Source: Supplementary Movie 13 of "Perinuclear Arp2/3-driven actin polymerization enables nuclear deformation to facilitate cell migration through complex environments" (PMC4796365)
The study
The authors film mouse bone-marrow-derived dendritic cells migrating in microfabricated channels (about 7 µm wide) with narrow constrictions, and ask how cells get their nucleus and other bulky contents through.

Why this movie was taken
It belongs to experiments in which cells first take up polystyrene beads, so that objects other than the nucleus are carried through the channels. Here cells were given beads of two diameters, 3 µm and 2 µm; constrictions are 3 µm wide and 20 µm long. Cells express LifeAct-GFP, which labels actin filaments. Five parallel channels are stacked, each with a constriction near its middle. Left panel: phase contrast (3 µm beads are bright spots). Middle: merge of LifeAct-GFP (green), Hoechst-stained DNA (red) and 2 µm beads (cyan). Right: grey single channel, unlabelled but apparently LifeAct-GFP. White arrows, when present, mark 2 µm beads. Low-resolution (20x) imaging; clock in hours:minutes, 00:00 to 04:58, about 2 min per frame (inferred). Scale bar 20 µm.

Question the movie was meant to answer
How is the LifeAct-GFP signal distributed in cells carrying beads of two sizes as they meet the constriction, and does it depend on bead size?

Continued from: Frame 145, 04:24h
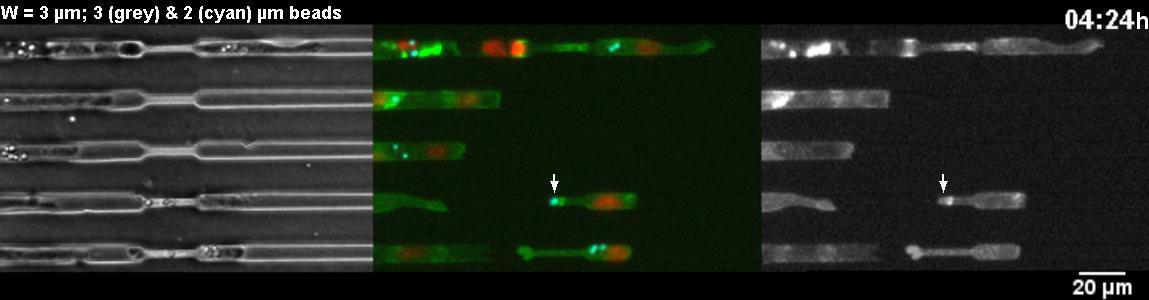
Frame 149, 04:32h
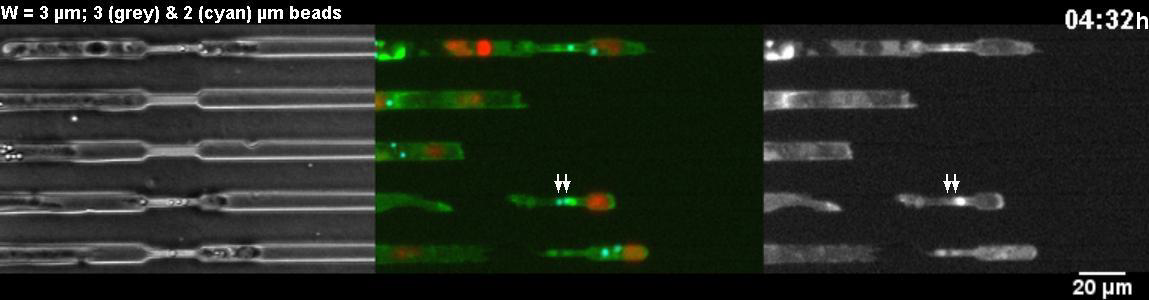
The fourth channel's cell slides partly back just after its nucleus clears the gap. It advances until 04:26, then its front retracts about 13 µm and its nucleus backs up about 9 µm toward the exit, while the rear extends through the gap and past the entrance, over the large bead it had left at the mouth. Two 2 µm beads, now resolved, hold in the gap. LifeAct condenses into a focus just ahead of them, on a round object without their signal, so it is most likely a coat on a 3 µm bead.

The top channel's cells retreat together: the leader's front by about 29 µm and its nucleus by nearly 20 µm. One of its 2 µm beads is carried back into the gap by 04:32 within an already bright strand, so cytoplasm is flowing rearward; the other stays at the exit. The compact nucleus withdraws within continuous LifeAct signal beside an ordinary nucleus, favouring a corpse carried by the second cell.

The bottom cell advances about 7 µm and its tail leaves the entrance, while the shed bead stays in the gap, consistent with a released snag. The second channel's front also advances.

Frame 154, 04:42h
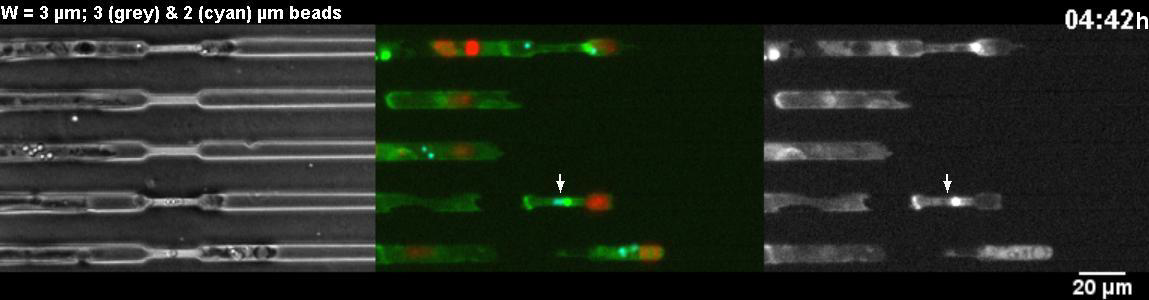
The fourth channel's cell stops sliding back. The extension behind the entrance withdraws by 04:36 into a blunt, LifeAct-rich end, probably contracting, just beyond the large bead at the mouth, while nucleus and front hold. The compact focus persists on a round object about 3 to 5 µm ahead of the arrowed 2 µm bead signal. Phase resolves the three in line, the front one coated and the two 2 µm beads not, so actin again favours the larger bead at the same confinement.

The third channel's cell advances about 16 µm, fastest at the end, bringing a cluster of beads into view, two with the 2 µm signal. They are unsqueezed and none has a clear shell; a LifeAct arc overlapping the cluster's rear edge may be a follower's front.

The bottom cell moves on about 8 µm, leaving a faint tail across the shed bead. In the top channel, the 2 µm bead that was carried back has passed right through to the entrance side, uncoated. LifeAct clears from the leader's strand and from 04:34 concentrates behind its nucleus, over a large bead drawn back into the exit. The cell and corpse behind retreat together. The second channel's neighbour detaches, exposing an actin-rich rear, yet its nucleus barely moves.

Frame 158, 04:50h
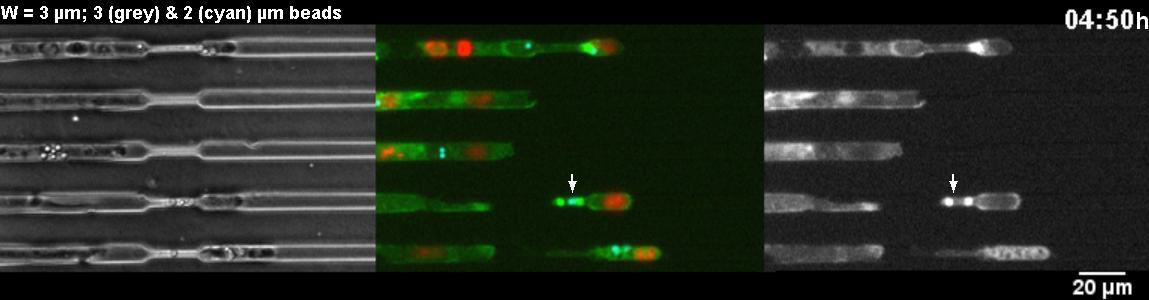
The fourth channel's cell resumes forward movement and takes its left-behind bead with it. The large bead at the mouth is drawn into the gap at 04:44 as LifeAct brightens around it, and the rear shortens about 14 µm, fastest before 04:46. The nucleus gains about 8 µm, and the front overshoots, then partly retracts. The 2 µm bead signal moves only about 5 µm, so the tail closes up behind it. By 04:50 two compact foci flank it: the front one on the bead already coated, the rear one where the newly entered bead should be. Neither centres on the 2 µm beads. Rear contraction may add to the rear focus, since it also marks the tail tip.

In the third channel, a second nucleus appears behind the leader, so the arc there was probably this follower's front. The beads advance in step with the leader's nucleus, without an evident shell.

The second channel's nucleus advances before its neighbour returns, so contact is not required. The top leader remains stalled, its LifeAct still over the bead at the exit; the bottom cell stalls too.

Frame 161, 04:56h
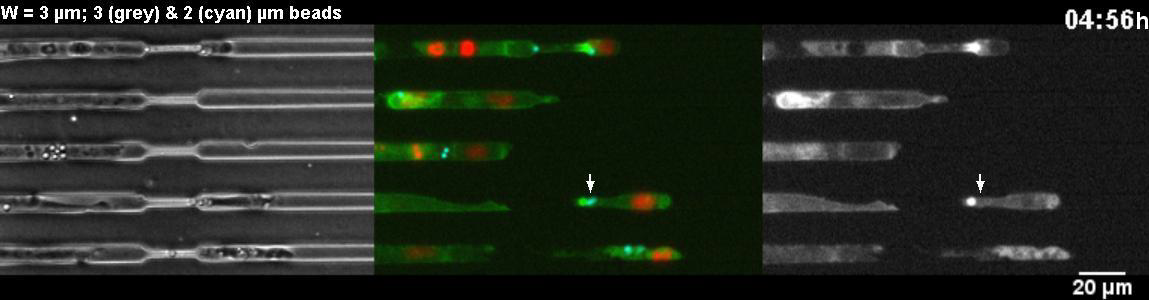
The fourth channel's cell draws almost its whole rear out of the constriction. Its nucleus advances, slips back about 3 µm at 04:54, then gains about 9 µm by 04:56, and the arrowed 2 µm bead signal moves about 7 µm to the exit. Two foci remain until 04:54. At 04:56 the front one is gone as the leading beads pass the exit, while the rear one, still just inside the gap over a round object, is bright. This fits actin leaving a 3 µm bead once it is no longer squeezed, though contraction at the tail tip would also make a rear focus. The 2 µm beads have stayed uncoated.

In the second channel, both nuclei jump forward together about 8 µm in the last step. The neighbour's LifeAct-rich rear rounds up as the leading cell sends a thin process about 10 µm into the gap. Rear contraction is probably pushing the pair, though traction by the front could contribute.

The third channel's bead cluster, probably 3 µm beads with two 2 µm ones, still lacks obvious shells while unsqueezed. The bottom cell advances about 8 µm, ending its stall; the top leader remains stalled.

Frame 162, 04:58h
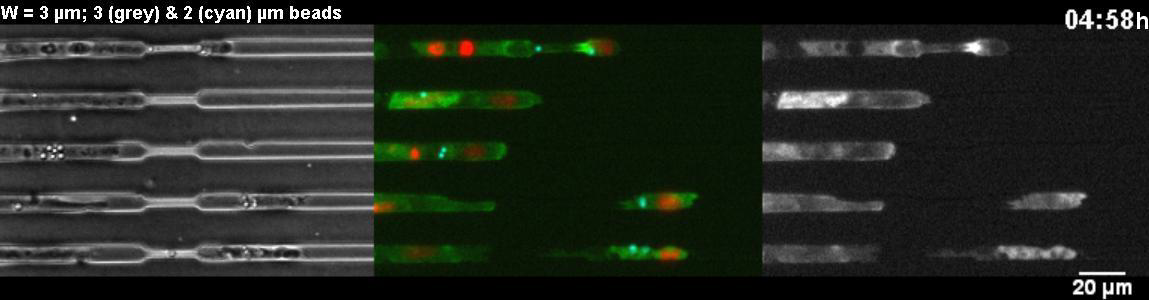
The fourth channel's cell completes its passage as its rear snaps forward. Over two minutes the 2 µm bead signal moves about 22 µm, while the nucleus and front gain only about 11 µm, so the bead-to-nucleus gap roughly halves. All its beads are now out of the gap, clustered in the tail, and the last bright LifeAct focus has disappeared, leaving diffuse signal and a pointed tail beyond the exit. Recoil of a stretched, contracted tail fits the speed, and loss of a coat when the last 3 µm bead is freed fits the vanishing focus. The 2 µm beads emerge uncoated.

In the second channel, the neighbour's rounded, LifeAct-rich rear spreads into diffuse signal as the leading cell's process withdraws about 8 µm, its nucleus nearly still. The paired push was therefore transient.

The third channel's beads remain unsqueezed and uncoated; the bottom cell creeps about 3 µm, its shed bead still in the gap. The top leader ends stalled, with LifeAct condensed behind its nucleus over a large bead at the exit. Overall, compact coats favoured beads without the 2 µm signal, mostly while the gap held them, and the 2 µm beads never acquired a lasting one.

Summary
Dendritic cells move through confining channels by extending an actin-rich front and contracting their rear. Here the nucleus deformed and passed quickly, whereas bead-carrying rears often snagged. In the top channel, the leader's nucleus was emerging by 00:20, but its two probable 3 µm beads, each in a compact LifeAct coat (from 00:24 and 01:12), held its tail in the gap. The first left near 02:24 and the second at 03:34, each losing its coat at the exit. The leader later flowed back, returning one 2 µm bead to the entrance side, and ended stalled. In the bottom channel, one cell aborted (00:34), another passed freely (01:12–01:24), and a third got its nucleus out by 01:40, then stalled on a coated bead. At 04:22 the coat collapsed, the bead stayed behind and the cell advanced. The fourth channel's nucleus crossed at 04:16–04:22, and its tail snapped free by 04:58. The second and third channels' cells reversed, pushed neighbours or stalled, without passing a nucleus.

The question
LifeAct marks fronts, cortex and contracting rears, and it also forms compact coats about 3 µm across in the constriction. Where phase resolves beads, most of these foci lie on round objects that lack the 2 µm signal (top, 02:02 and 03:14–03:32; bottom, 02:02–04:20; fourth channel, 04:36), so most likely on 3 µm beads. The 2 µm beads in the same strands lacked them and passed uncoated. Size dependence is therefore well supported. Squeezing matters too: coats vanished when beads left the narrow part (02:24, 02:52, 03:34) and returned on re-entry (02:58), and the third channel's unsqueezed beads had none. A related bead movie of the study shows foci on single beads in gaps of the same width. The rule is not strict. One probable 3 µm bead left the bottom gap with little LifeAct by 02:14, a ring seemed to enclose an unsqueezed bead at 03:48, and a patch formed in an empty stretch of gap at 03:40. The 3 µm beads are identified by shape and absence of the other label.

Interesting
First, the rear, more than the nucleus, often limited passage: nuclei crossed within about 10 minutes, while bead-holding tails stayed snagged for up to hours. The rigid beads, unlike the deformable nucleus, are the likely cause; confidence is fairly high. Compare bead-free cells, and inhibit myosin II locally.

Second, coats assemble and vanish within a few minutes as beads enter or leave the gap, and can switch between neighbouring beads (01:02, 02:20–02:24). Actin could respond to the squeeze on cargo, push it forward, or simply hold it. Confidence in the dynamics is high, but low in function. Use faster imaging with fluorescent 3 µm beads, with and without Arp2/3 inhibition.

Third, the bottom cell probably shed its wedged bead: a round object remained where the focus collapsed at 04:22, and the cell then moved on. Whether coat loss releases the bead or follows release is open. Confidence is high that the bead stayed, lower on how. A membrane marker would show whether it was expelled or pinched off with tail.

